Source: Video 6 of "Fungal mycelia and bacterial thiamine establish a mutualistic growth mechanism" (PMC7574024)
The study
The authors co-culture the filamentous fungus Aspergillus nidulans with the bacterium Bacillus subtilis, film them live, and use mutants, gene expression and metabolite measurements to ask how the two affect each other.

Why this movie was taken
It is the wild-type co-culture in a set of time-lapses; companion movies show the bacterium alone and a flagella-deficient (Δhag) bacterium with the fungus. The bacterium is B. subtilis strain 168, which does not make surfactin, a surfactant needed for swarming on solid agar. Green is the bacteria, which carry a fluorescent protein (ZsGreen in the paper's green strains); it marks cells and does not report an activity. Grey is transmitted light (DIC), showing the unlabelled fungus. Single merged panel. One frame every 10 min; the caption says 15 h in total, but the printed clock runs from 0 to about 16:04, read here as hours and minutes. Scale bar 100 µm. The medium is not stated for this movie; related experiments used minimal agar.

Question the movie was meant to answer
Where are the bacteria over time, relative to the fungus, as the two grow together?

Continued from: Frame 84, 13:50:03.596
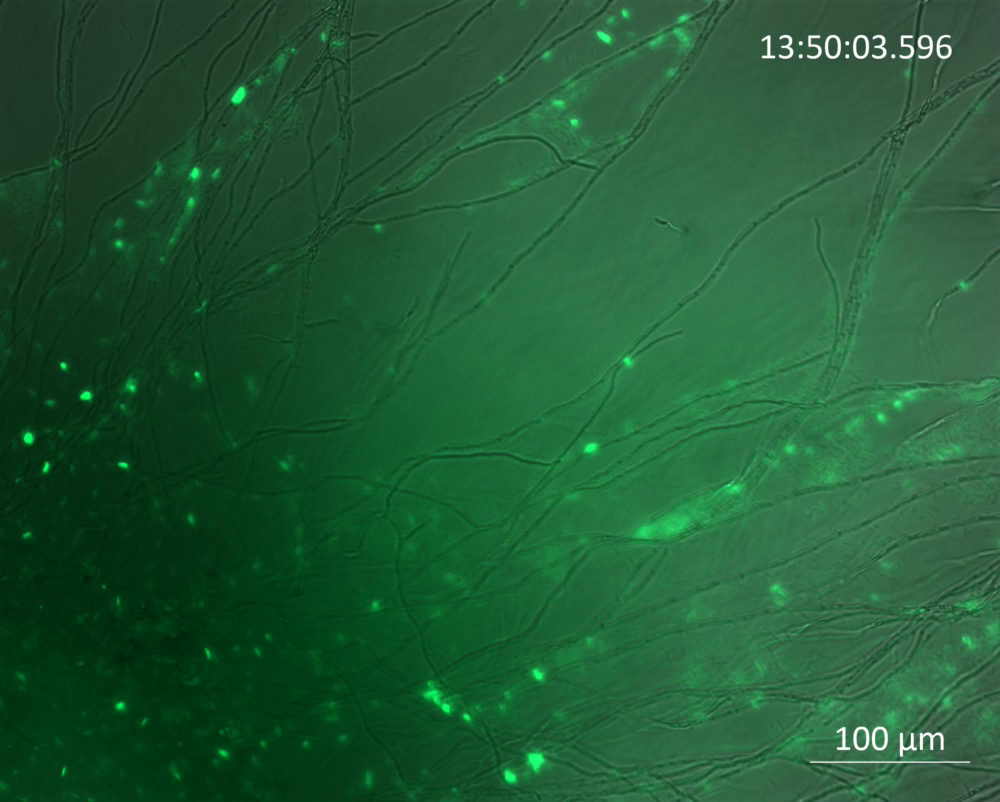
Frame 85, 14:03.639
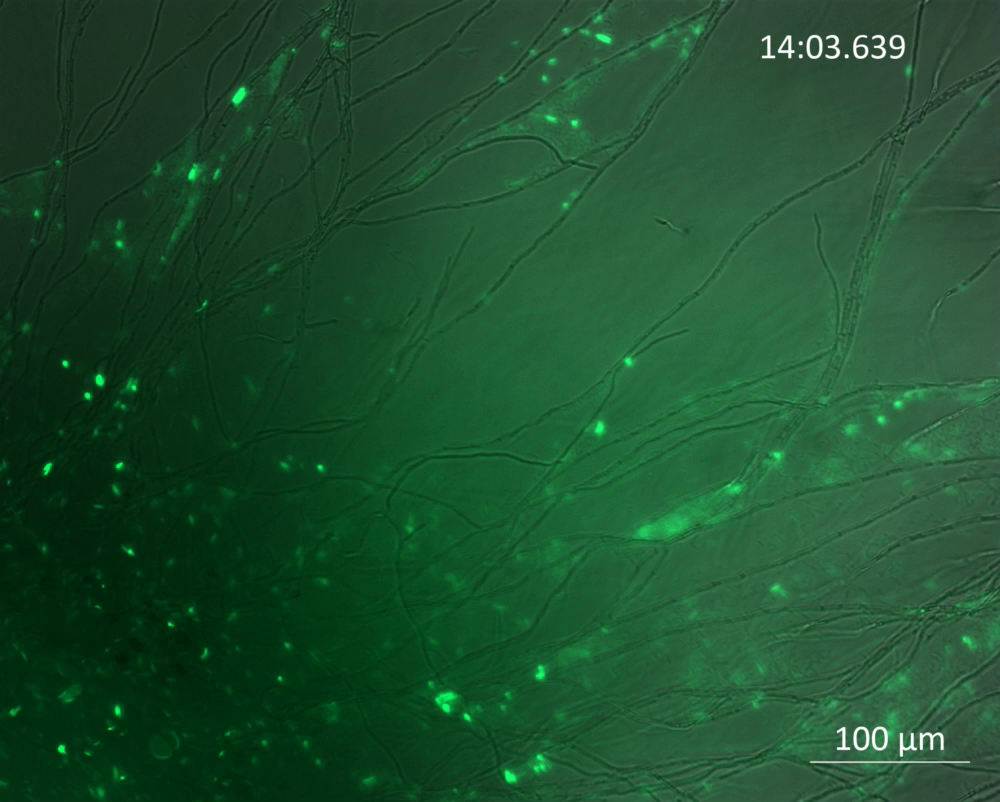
The *B. subtilis* population keeps exchanging places within the fungal network, and a group that looked permanently settled now joins the mobile fraction. One of the three groups I called fixed, beside the branch that crosses a long hypha, held the same spot from about 8:40 to 13:50; within 10 minutes that spot is empty and a similar bright clump lies about 14 µm farther outward. If it is the same clump, it moved at more than 1 µm per minute after five hours at rest, so long residence does not prove firm attachment. The cell at the crossing held still.

Inside the inoculum, one bright clump is gone, another appears and many small rods change position. That is too fast for division, so swimming or flow in liquid among the filaments is likely, though slightly sharper focus now also reveals more rods. The dense wedge barely changes, and one of the original three groups, in the narrow space between bundled hyphae, still holds its place, probably because cells there are attached or crowded. Along the lower hyphae, by contrast, a string of clumps draws together into one compact body, so clusters can form as quickly as they open.

Visible branch tips advance only about 2–4 µm, so this redistribution does not depend on new fungal growth. Open agar remains nearly empty.

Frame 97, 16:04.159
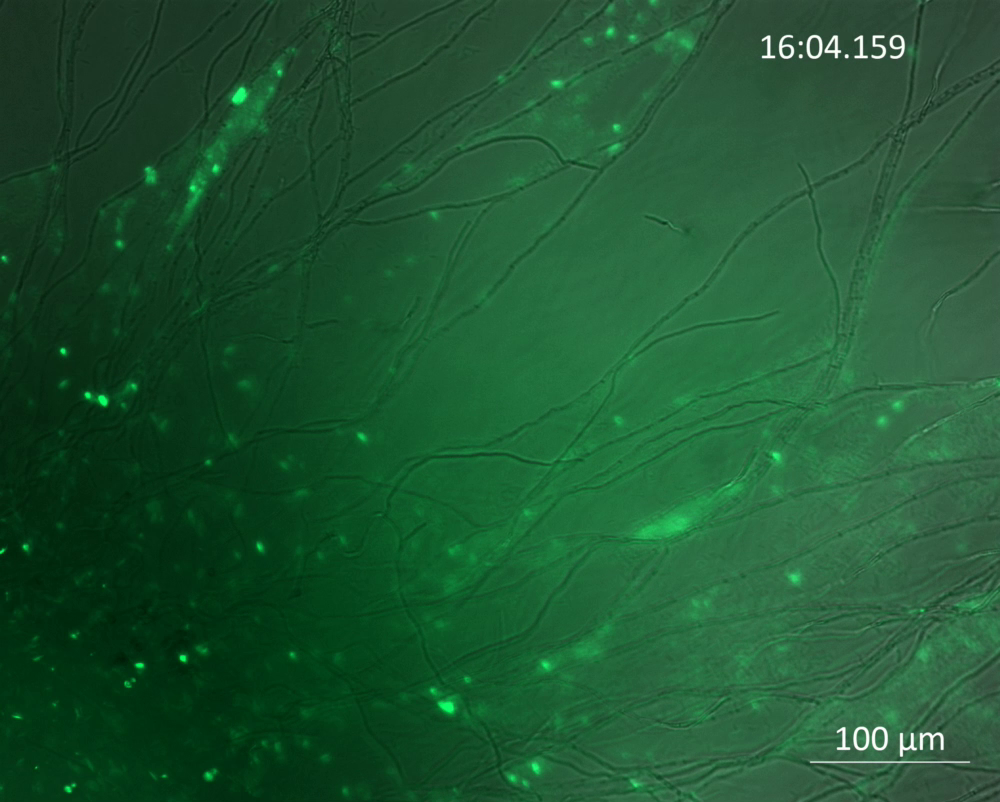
*B. subtilis* ends the movie consolidating in one pocket the fungus built earlier. The long, narrow space between bundled hyphae held scattered clumps and a short string at 14:00; bright signal there about triples in area by 15:20, when it is nearly continuous over about 145 µm, then stays level to 16:00, still bounded by filaments. The distant colony, before hyphae reached it, took roughly two hours to double in area, so arriving cells probably add to division here. One bright group in that space never moves. A field-wide focus change around 15:20 explains some of the switch between sharp rods and haze.

Elsewhere residence stays temporary. The long-settled group that left its place at 14:00 shifts back and forth over about 30 µm between two neighbouring hyphae, then is lost by 15:50, so only one of the three fixed groups lasts. The cell I described as staying at the hyphal crossing is gone by 14:30, and a clump on the lead hyphae at 15:20 is gone by 15:40. That crossing branch still extends, at roughly 0.5 µm per minute. A bare branch grows at about 0.3 µm per minute and crosses a long hypha without bacteria following within the hour, so a new junction does not guarantee colonisation.

Open agar remains nearly empty, so hyphae set where bacteria go. Flagella probably carry most of that spread: in the companion Δhag movie, bacteria overgrown by hyphae for hours stay mostly in compact colonies.

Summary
*A. nidulans* builds a branching network by growing at its hyphal tips, and *B. subtilis* multiplies and moves within it. At 0:00, short germlings and a few ZsGreen-marked chains lie apart. By 4:10, hyphae cross bare agar at about 1 µm per minute and bacteria line parts of them, while settled chains grow in place without needing contact. From about 4:40, cells appear along more hyphae, a few right behind the tips. Clusters reached or closely passed by hyphae then loosen, one by 6:10, a small chain by 8:00 and the distant colony between about 6:50 and 8:50. By 9:10, bacteria fill spaces bounded by filaments. That spread outpaces growth, so swimming or flow in liquid held by hyphae is probable. Leading tips reach about 1.9 µm per minute, mostly with bare hypha just behind them. After 10:30, hyphae join and bacteria redistribute, some apparently back toward the inoculum. Two of three long-fixed groups come loose, at 11:40 and 14:00. By 16:04, several pockets are densely occupied while other cells come and go.

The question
The bacteria begin scattered on agar, away from visible fungus (0:00), and become concentrated along hyphae and in the gaps between them. Attachment along hyphae is visible at 4:10, filled gaps at 9:10, and continued confinement to the network at 12:30 and 16:04. Open agar stays nearly free of distinct cells; background glow rises evenly there, which could hide dim ones. Bacteria usually trail the tips, but some keep within about 10 µm of a tip for over an hour.

The movie answers where the bacteria are clearly at the scale of the network. Two companion movies help with how. Without fungus, the same bacterium grows as chains that merge into a sheet with a sharp edge and sheds no cells ahead. In the Δhag movie, hyphae cross the field but bacteria stay as compact colonies near the inoculum: the area within 10 µm of bacteria goes from about 3 to 5% in 14.7 h, against about 1 to 20% here. Flagella are therefore probably needed for the wide spread. The comparison is one movie each and the Δhag colonies start larger, and 10-minute intervals cannot follow individual cells.

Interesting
1. Compact colonies disperse after hyphae arrive, some without visible contact (6:10, 6:50–8:50, and a chain about 15 µm from a hypha at 7:40–8:00). Hyphae may supply liquid, or chains may switch to separate motile cells; sigma-D drives both cell-separating enzymes and flagella in this bacterium (PMC13277317). One Δhag colony also loosens among hyphae, late and only into a smear under about 100 µm, so loosening itself may not need flagella. The timing is strong; the cause is uncertain. Test with inert fibres or killed hyphae and a motility-gene reporter.

2. Bacteria fill gaps between converging hyphae, and one wedge stays dense from 9:10 to 16:04 while the lens-shaped gap largely empties by 10:30. Trapped liquid could create pockets, with attachment or matrix retaining cells in some. The confinement is clear; retention by matrix is a guess, and a group at rest for five hours still came loose. Test with fluorescent beads, matrix mutants and photoactivated cells.

3. Late visible branches extend at about 0.3–0.5 µm per minute, against 1.9 for earlier leaders, and bare branches are slow too. Local depletion or diffusing metabolites could explain this, as could an intrinsic difference between branches and leaders. In the Δhag movie one bacteria-free late branch grows at about 1.1 µm per minute while others stay short, so branches vary. I am moderately sure direct contact is not required. Test with fungus alone, matched hyphae and added nutrients.

